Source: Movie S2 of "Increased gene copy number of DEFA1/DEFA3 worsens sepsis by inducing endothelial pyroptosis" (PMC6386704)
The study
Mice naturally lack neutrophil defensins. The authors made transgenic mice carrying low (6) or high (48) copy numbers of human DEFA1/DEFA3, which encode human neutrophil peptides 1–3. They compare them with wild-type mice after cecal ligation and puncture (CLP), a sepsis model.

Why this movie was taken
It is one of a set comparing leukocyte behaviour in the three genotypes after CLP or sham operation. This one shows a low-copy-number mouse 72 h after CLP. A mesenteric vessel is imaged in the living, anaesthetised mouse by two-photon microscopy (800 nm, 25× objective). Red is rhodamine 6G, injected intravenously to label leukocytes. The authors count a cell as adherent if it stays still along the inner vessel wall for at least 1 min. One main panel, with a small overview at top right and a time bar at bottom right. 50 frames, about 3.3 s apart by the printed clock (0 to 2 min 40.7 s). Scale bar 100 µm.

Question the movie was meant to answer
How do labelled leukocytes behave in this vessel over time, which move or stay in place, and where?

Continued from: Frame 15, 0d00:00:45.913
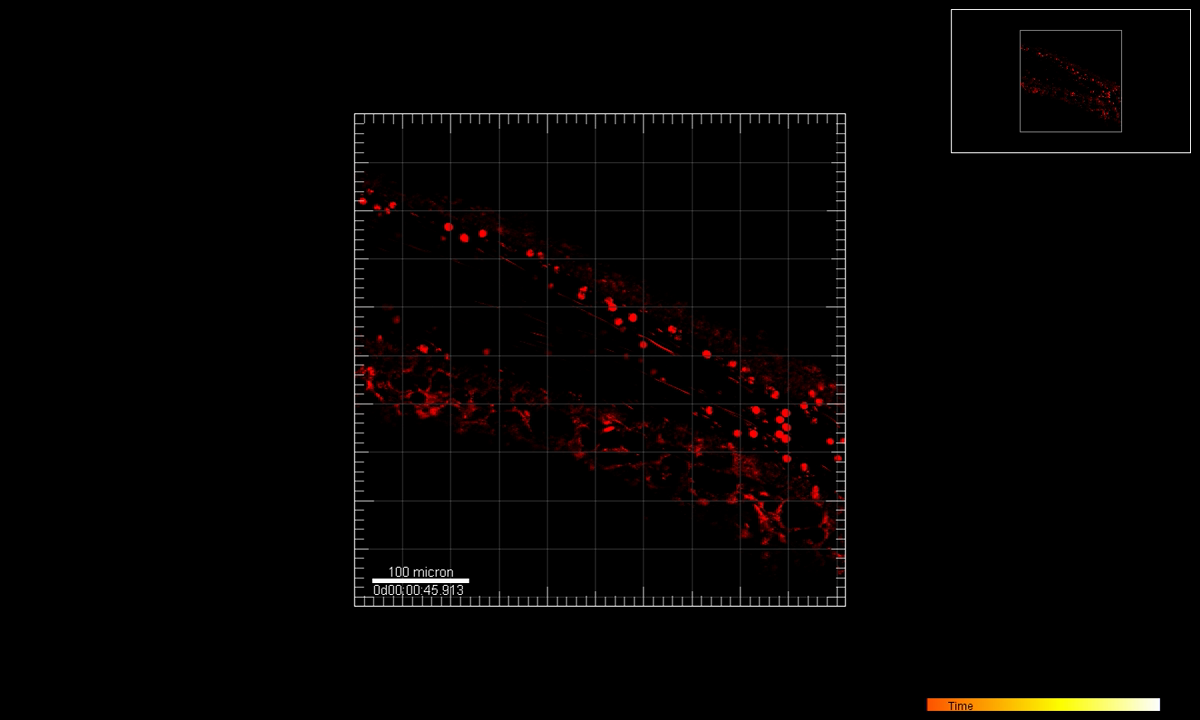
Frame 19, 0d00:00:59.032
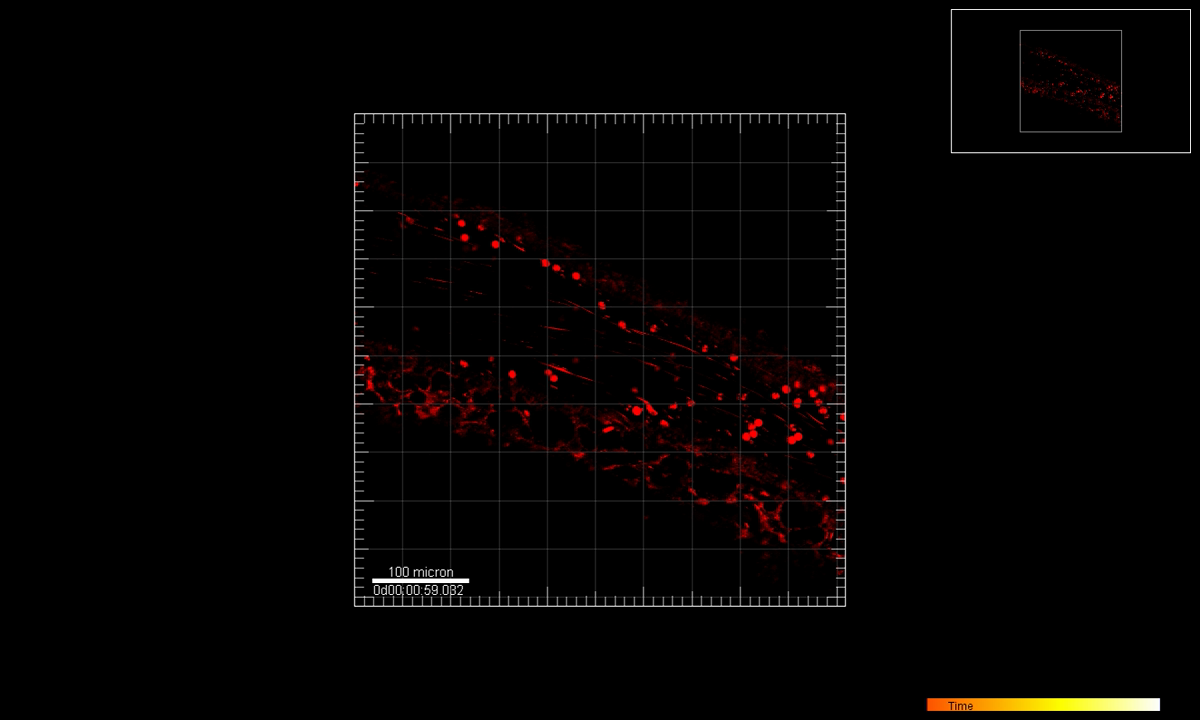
The leukocytes now show intermediate behaviour between rolling and arrest. Of the tight cluster in the downstream crowd, about three probably rolled 35–40 µm onward in one interval, while two kept their places for about 10 s. By 59 s those places are empty and a pair lies roughly 13 µm ahead, most likely the same cells released. Such pauses fit brief or partial integrin engagement failing under flow, although replacement is possible.

Other leukocytes remain held. The upstream upper-wall cell and the one near the upper wall in the crowd have both kept their places for 59 s, one frame short of the criterion, the deeper one for about 52 s and the small one near the downstream edge for about 23 s. A further cell has settled beside the held upper-wall cell in the crowd and stayed about 10 s. The deeper cell has rollers gathered against it again, yet has not moved, so contact alone does not dislodge it.

Supply has shifted. A new group has refilled the lower wall, one cell probably rolling at 10–15 µm/s, while the upper wall's far upstream end has thinned. One upper-wall roller makes only about 7 µm/s, so speed still varies between cells.

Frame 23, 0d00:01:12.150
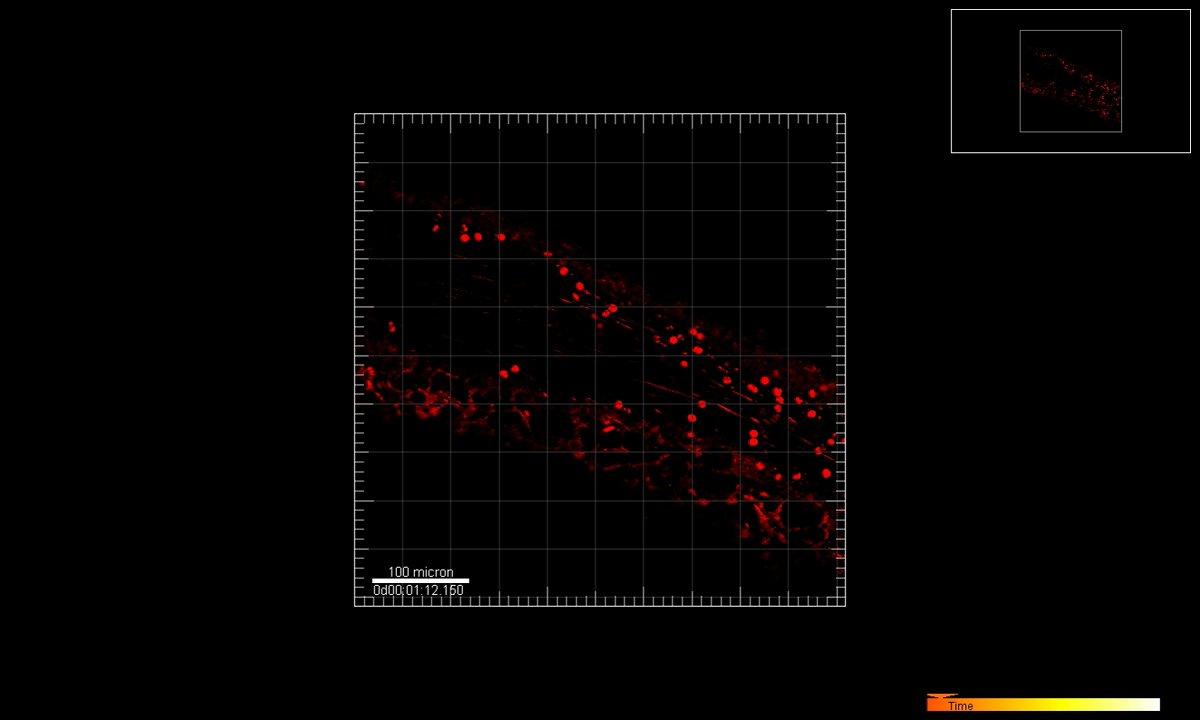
Three leukocytes are now adherent by the study's definition. The upstream upper-wall cell and the one near the upper wall in the downstream crowd have both kept their places for 72 s, and the deeper crowd cell for about 66 s since it stopped. Their hold has outlasted repeated cell traffic, which fits integrin-mediated arrest better than slow selectin rolling, although no integrin is labelled here.

The rollers gathered against the deeper cell left within one interval at about 7 µm/s, then probably sped up to 9–11 µm/s, and another has since come alongside. It may briefly slow passing cells but does not capture them. The small cell near the downstream edge, at about 36 s, and the cell that settled beside the held upper-wall cell in the crowd, at about 23 s, remain short of the criterion.

Rolling remains the main behaviour. A loose group of about five cells probably moved along the upper-wall side into the crowd at about 15 µm/s, while the lower-wall group moved on at 11–12 µm/s, leaving few cells behind it. Firm arrest therefore involves a small minority of the visible leukocytes.

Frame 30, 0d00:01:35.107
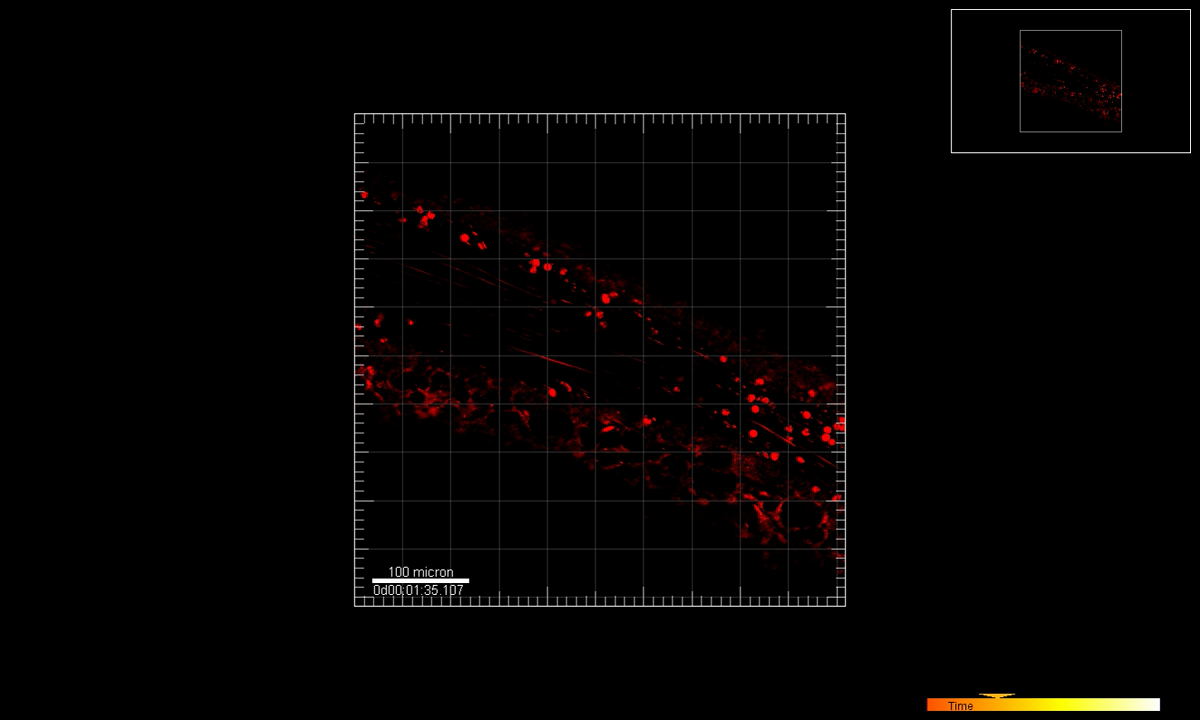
Three leukocytes now clearly meet the study's adhesion criterion and a fourth is on its threshold, while most others keep rolling. The upstream upper-wall cell and the one near the upper wall within the downstream crowd have held for 95 s, the deeper crowd cell for about 88 s, and the small cell near the downstream edge for about 59 s. The cell that had settled beside the upper-wall crowd cell did not persist as a discrete cell: after about 26 s it dimmed and blurred into the wall signal from about 76 s. It may have moved out of the optical section or flattened against the wall, and the frames do not show which.

A batch of about ten rollers moved through the crowd at roughly 8–12 µm/s and gathered around the deeper cell near 92 s. By 95 s much of the group had moved on, yet the held cell had not shifted. Such resistance fits sustained integrin bonds, but it also means these held cells did not visibly recruit lasting neighbours.

Behind that batch, the mid-vessel upper wall is nearly bare, while a new group upstream rolls past the held cell there at about 12–17 µm/s. A lower-wall cell advances steadily at about 12 µm/s. Crowding therefore rises and falls with delivery, while arrest stays rare.

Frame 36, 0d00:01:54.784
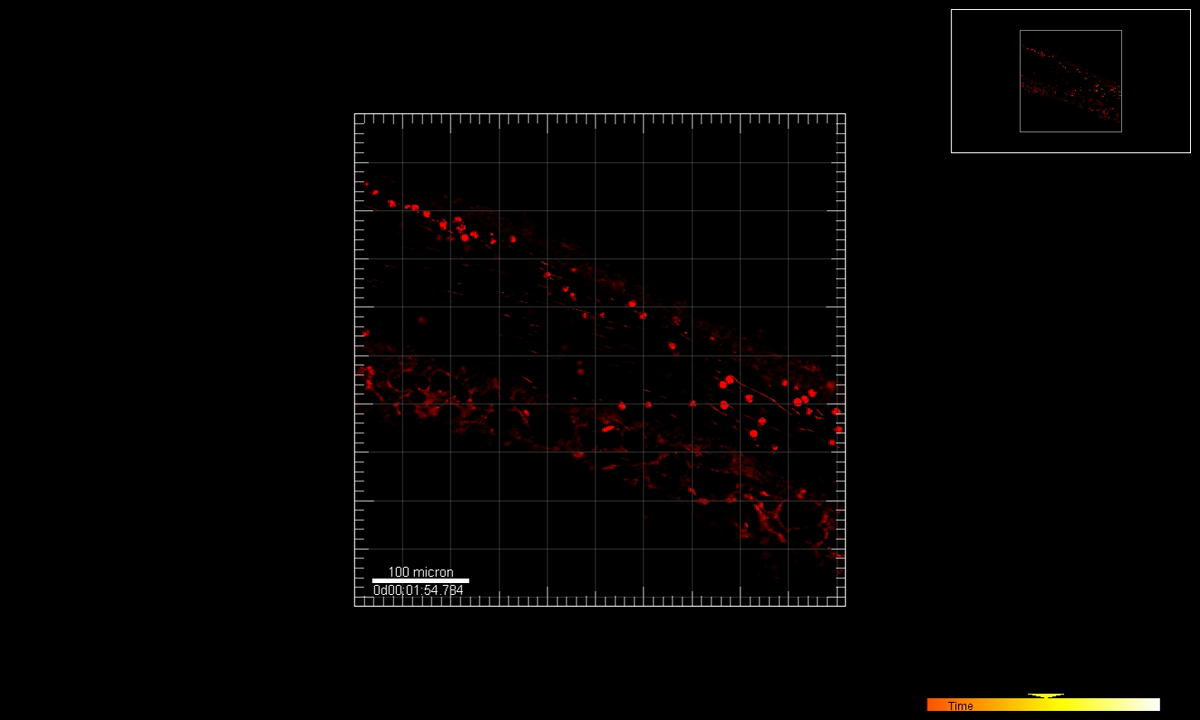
The arrested leukocytes stay in place while a whole batch of rollers passes them, so firm adhesion persists without visibly spreading to the rollers. The upstream upper-wall cell and the one near the upper wall in the crowd have now held for about 115 s, the deeper crowd cell for about 108 s, and the small cell near the downstream edge, now past the criterion, for about 79 s. That makes four adherent cells.

The mid-vessel batch rolled along the upper wall at roughly 12–18 µm/s and merged into the downstream crowd. Two rollers beside the deeper cell near 105 s had gone one interval later, probably at about 11 µm/s, so the contact was again temporary. The crowd's lower side has thinned as cells left.

About a dozen leukocytes now string along the upstream upper wall around the held cell, while the lower wall upstream is nearly empty. Uneven delivery probably explains this, though local slowing could contribute. Lasting arrest probably needs integrin activation that most of these rollers have not achieved.

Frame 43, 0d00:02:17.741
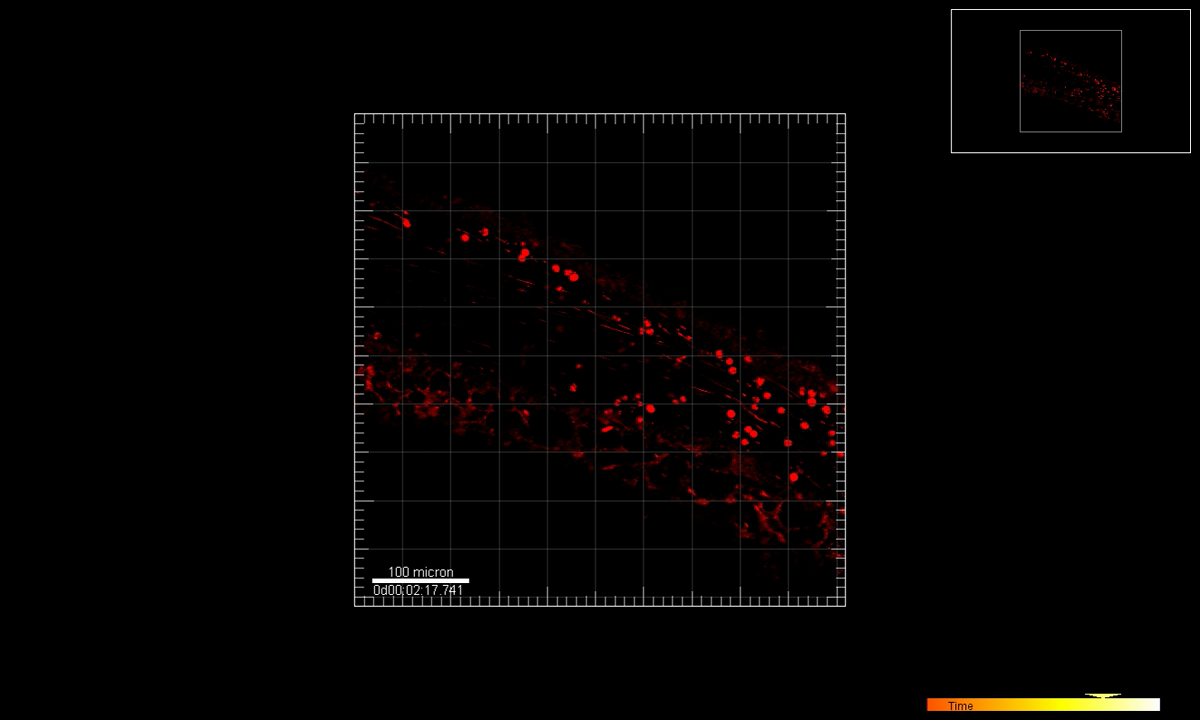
The dense batch of rolling leukocytes has moved from the upstream upper wall into the downstream crowd, so its string around the held cell reflected delivery more than lasting local capture. The batch reached mid-vessel near 125 s, probably at about 12–17 µm/s, then bunched as its leading cells entered the crowd at roughly 8–12 µm/s. By 138 s the upstream wall has thinned, while another group moves along the lower wall.

The same four leukocytes stay arrested: the upstream cell and the upper-wall cell in the crowd for 138 s, the deeper one for about 131 s and the small one near the downstream edge for about 102 s. A large leukocyte lay against the deeper cell at 131 s, then most likely rolled on in two steps of about 30 µm (9 µm/s). Close contact therefore again failed to produce arrest, consistent with transient selectin bonds beside sustained integrin adhesion, though neither is labelled.

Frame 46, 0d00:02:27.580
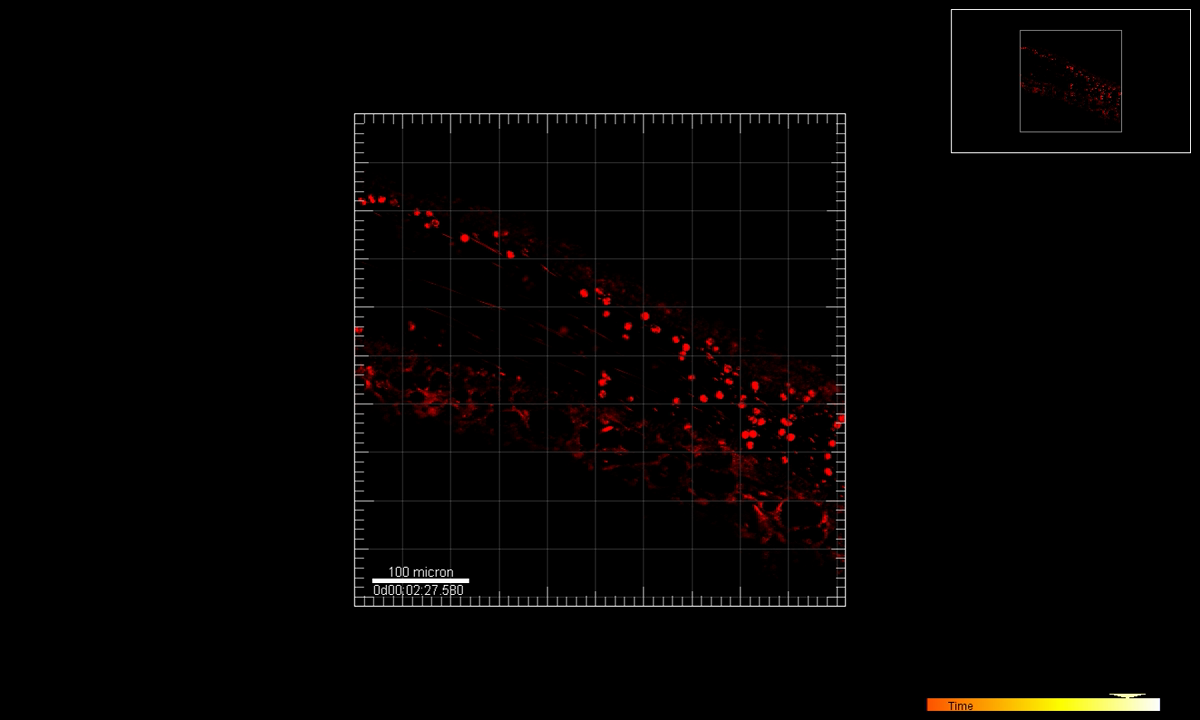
The arrested leukocytes are unchanged while the crowd around them renews. The upstream upper-wall cell and the upper-wall cell in the crowd have held for about 148 s, the deeper crowd cell for about 141 s and the small one near the downstream edge for about 111 s. These four are firmly held and no new lasting arrest is evident.

The large leukocyte that had lain against the deeper cell rolled about 37 µm in the next interval (11 µm/s), then left the view, so it regained speed after contact. Several others around the held cell near 141 s had mostly moved on by 144 s, and a fresh pair now touches it. Sustained integrin bonds probably hold this cell while its visitors keep only short-lived selectin bonds.

Delivery again drives the density: the mid-vessel upper-wall string advanced at probably about 15 µm/s, the lower-wall batch merged into the crowd, and a new upper-wall batch is entering upstream and rolling toward the held cell there.

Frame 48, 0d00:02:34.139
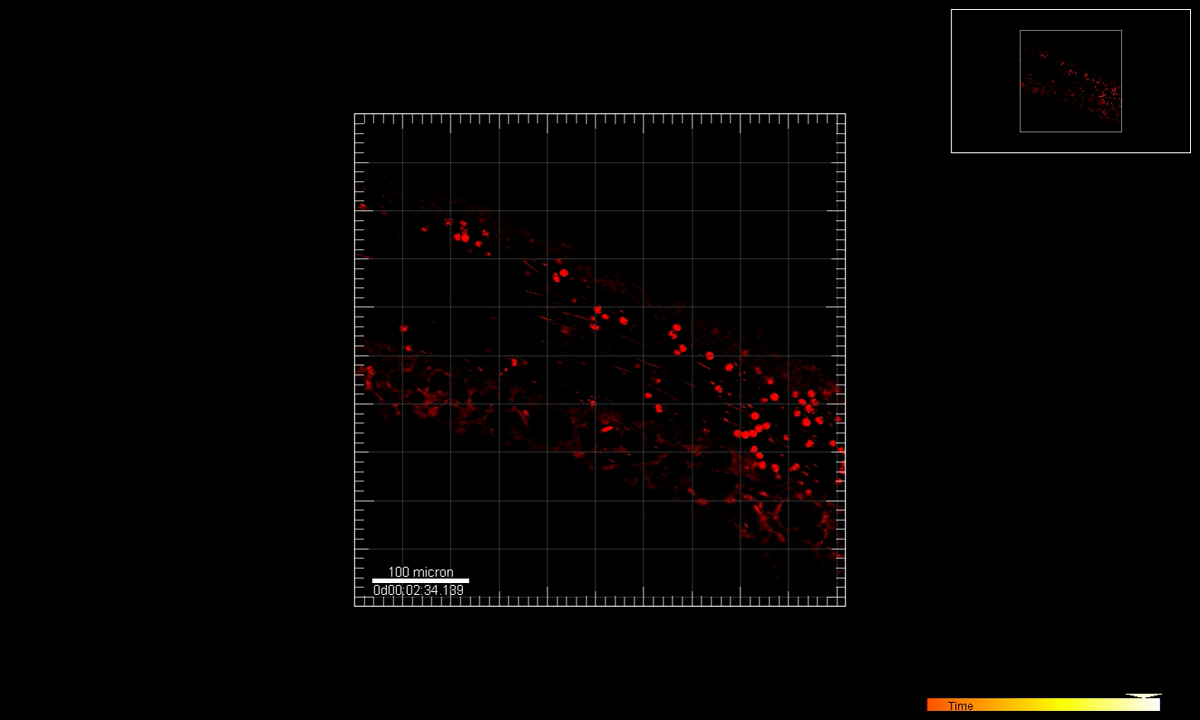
One leukocyte has paused beside the deeper held cell for about 6.6 s, while rolling continues around them. Of the pair touching that cell at 148 s, one has kept its place and the other has moved away or been replaced. New arrivals now make a short row of about five. The pause could be brief integrin engagement or an obstructed roller, but too little of the recording remains to test it against the 1-min criterion.

The four established cells stay arrested: the upstream upper-wall cell and the upper-wall cell in the crowd (about 154 s each), the deeper one (about 148 s) and the small one near the downstream edge (about 118 s).

The upper-wall batch has reached the upstream held cell, with one roller against it, and the wall behind is nearly empty. Mid-vessel upper-wall cells probably roll at about 15 µm/s, and a lower-wall pair at about 9 µm/s. Contact with a held cell has not been shown to produce lasting capture.

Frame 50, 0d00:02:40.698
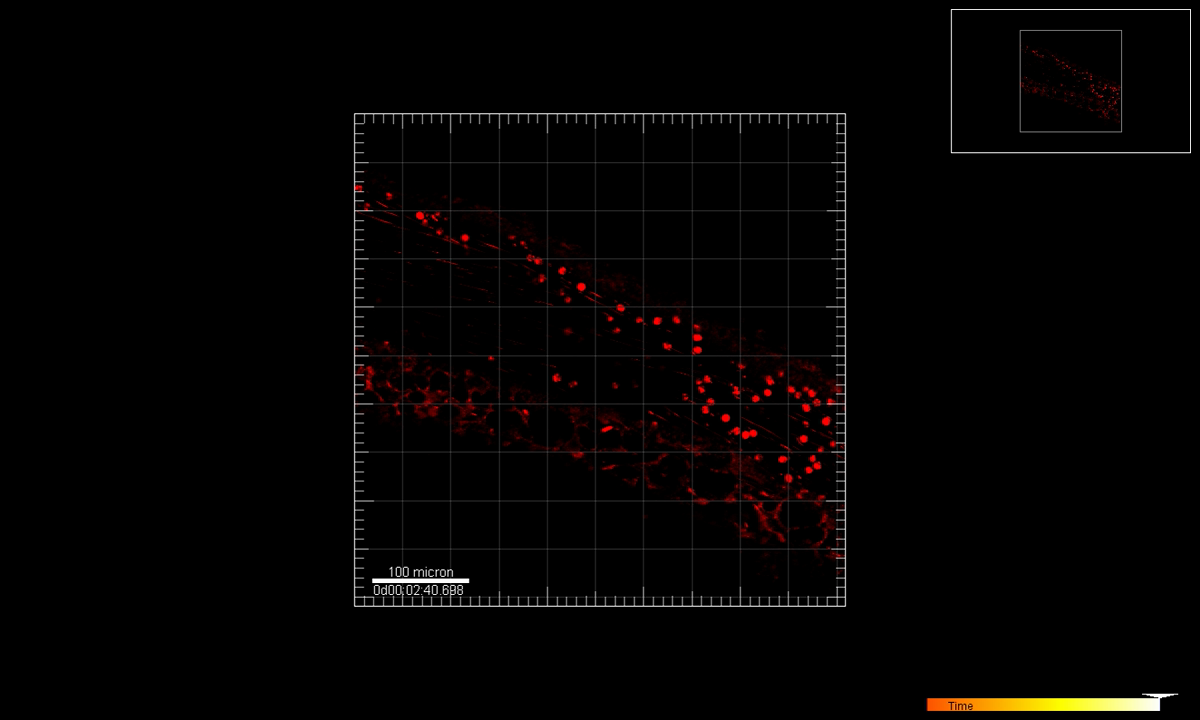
As recording ends, four leukocytes remain arrested while most others keep rolling: the upstream upper-wall cell and the upper-wall cell in the crowd (about 161 s each, the whole recording), the deeper one (about 154 s) and the small one near the downstream edge (about 125 s, shifting only about 4 µm in that time).

The leukocyte paused beside the deeper cell has now stayed about 13 s, outlasting its row-mates, which left or were replaced within one interval, and the roughly 10-s pauses seen earlier. It could be starting integrin engagement, but remains far short of 1 min. A pair rolling at about 12–13 µm/s with constant spacing has probably just reached them.

The roller touching the upstream held cell has gone, and another group is entering behind at probably 15 µm/s.

This vessel thus shows plentiful rolling with rare firm adhesion, so the step from selectin capture to sustained integrin binding probably limits arrest. Whether low DEFA1/DEFA3 copy number contributes requires the other genotypes and sham mice.

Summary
Blood carries leukocytes through this inflamed mesenteric vessel, probably a venule. In other inflamed venules, selectins slow leukocytes into rolling; partly activated β2 integrins slow them further and fully activated ones arrest them (PMC8417109). Rhodamine 6G marks the cells but not these molecules.

From 0 to 161 s, most visible leukocytes rolled toward the crowded downstream end, generally at about 6–17 µm/s, fastest along the mid-vessel upper wall (about 17 µm/s) and typically about 10 µm/s in the crowd, with some creeping at 2–4 µm/s. Fast streaks in the lumen show that blood kept flowing. Supply to each wall varied: the upper wall carried most at 46 s, the lower wall refilled by 59 s, and a dense upper-wall string at 115 s reached the downstream crowd by 138 s. The crowd turned over throughout.

Two cells paused about 10 s and probably released by 59 s, and another sat by the upper wall for about 26 s before blurring into the wall signal from 76 s. Four stayed arrested: one by the upstream upper wall and one by the upper wall in the crowd throughout, one deeper in the crowd from 6.6 s, and a small one near the downstream edge from about 36 s.

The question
Most labelled leukocytes roll along both walls and through the downstream crowd, while at least four stay in place for over 1 min. Three meet the criterion by 72 s and the small fourth just after 95 s. All four remain at 161 s, one upstream and three in the crowd.

The movie answers clearly that rolling dominates and arrest is rare. It answers only partly how many cells adhere in the whole vessel, because one optical section samples part of the wall. Upstream, cells hug the two walls with few between; downstream they fill the whole width, so the section probably grazes wall there and the crowd is not simply a pile-up. One vessel cannot show a genotype or CLP effect.

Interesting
1. When more rollers travel the upper wall, fewer travel the lower (46, 59, 115, 138 s). Upstream branches may share cells unevenly, or the optical section may shift slightly. The groups themselves are no larger than random arrival would produce, so regular pulses are not shown. My confidence is moderate for the opposition and low for its cause. Longer volumetric recordings that include upstream junctions, with a plasma tracer for flow, could test this.

2. Arrested cells keep their places within about 1 µm (the small one drifts about 4 µm) while rollers touch and leave them (72, 92–95, 131–141 s), without visibly gaining lasting neighbours. Arrest may depend on each cell's integrin activation, or on a small ligand patch. I am confident that they hold, but whether they delay passing cells is weakly supported, and a cell paused for about 13 s at the end is unresolved. Faster volumetric tracking with ICAM-1 labelling or integrin blockade could separate these.

3. Some rollers creep or pause for about 10 s, then move on (36–59 s), while one creeping cell stopped at 6.6 s and never left. Pausing cells may engage integrins only partly, or simply be obstructed. My confidence is moderate that these are the same cells and low for the cause. Faster imaging of sparsely labelled neutrophils, with LFA-1 or Mac-1 blockade, could test this and identify the cell type.

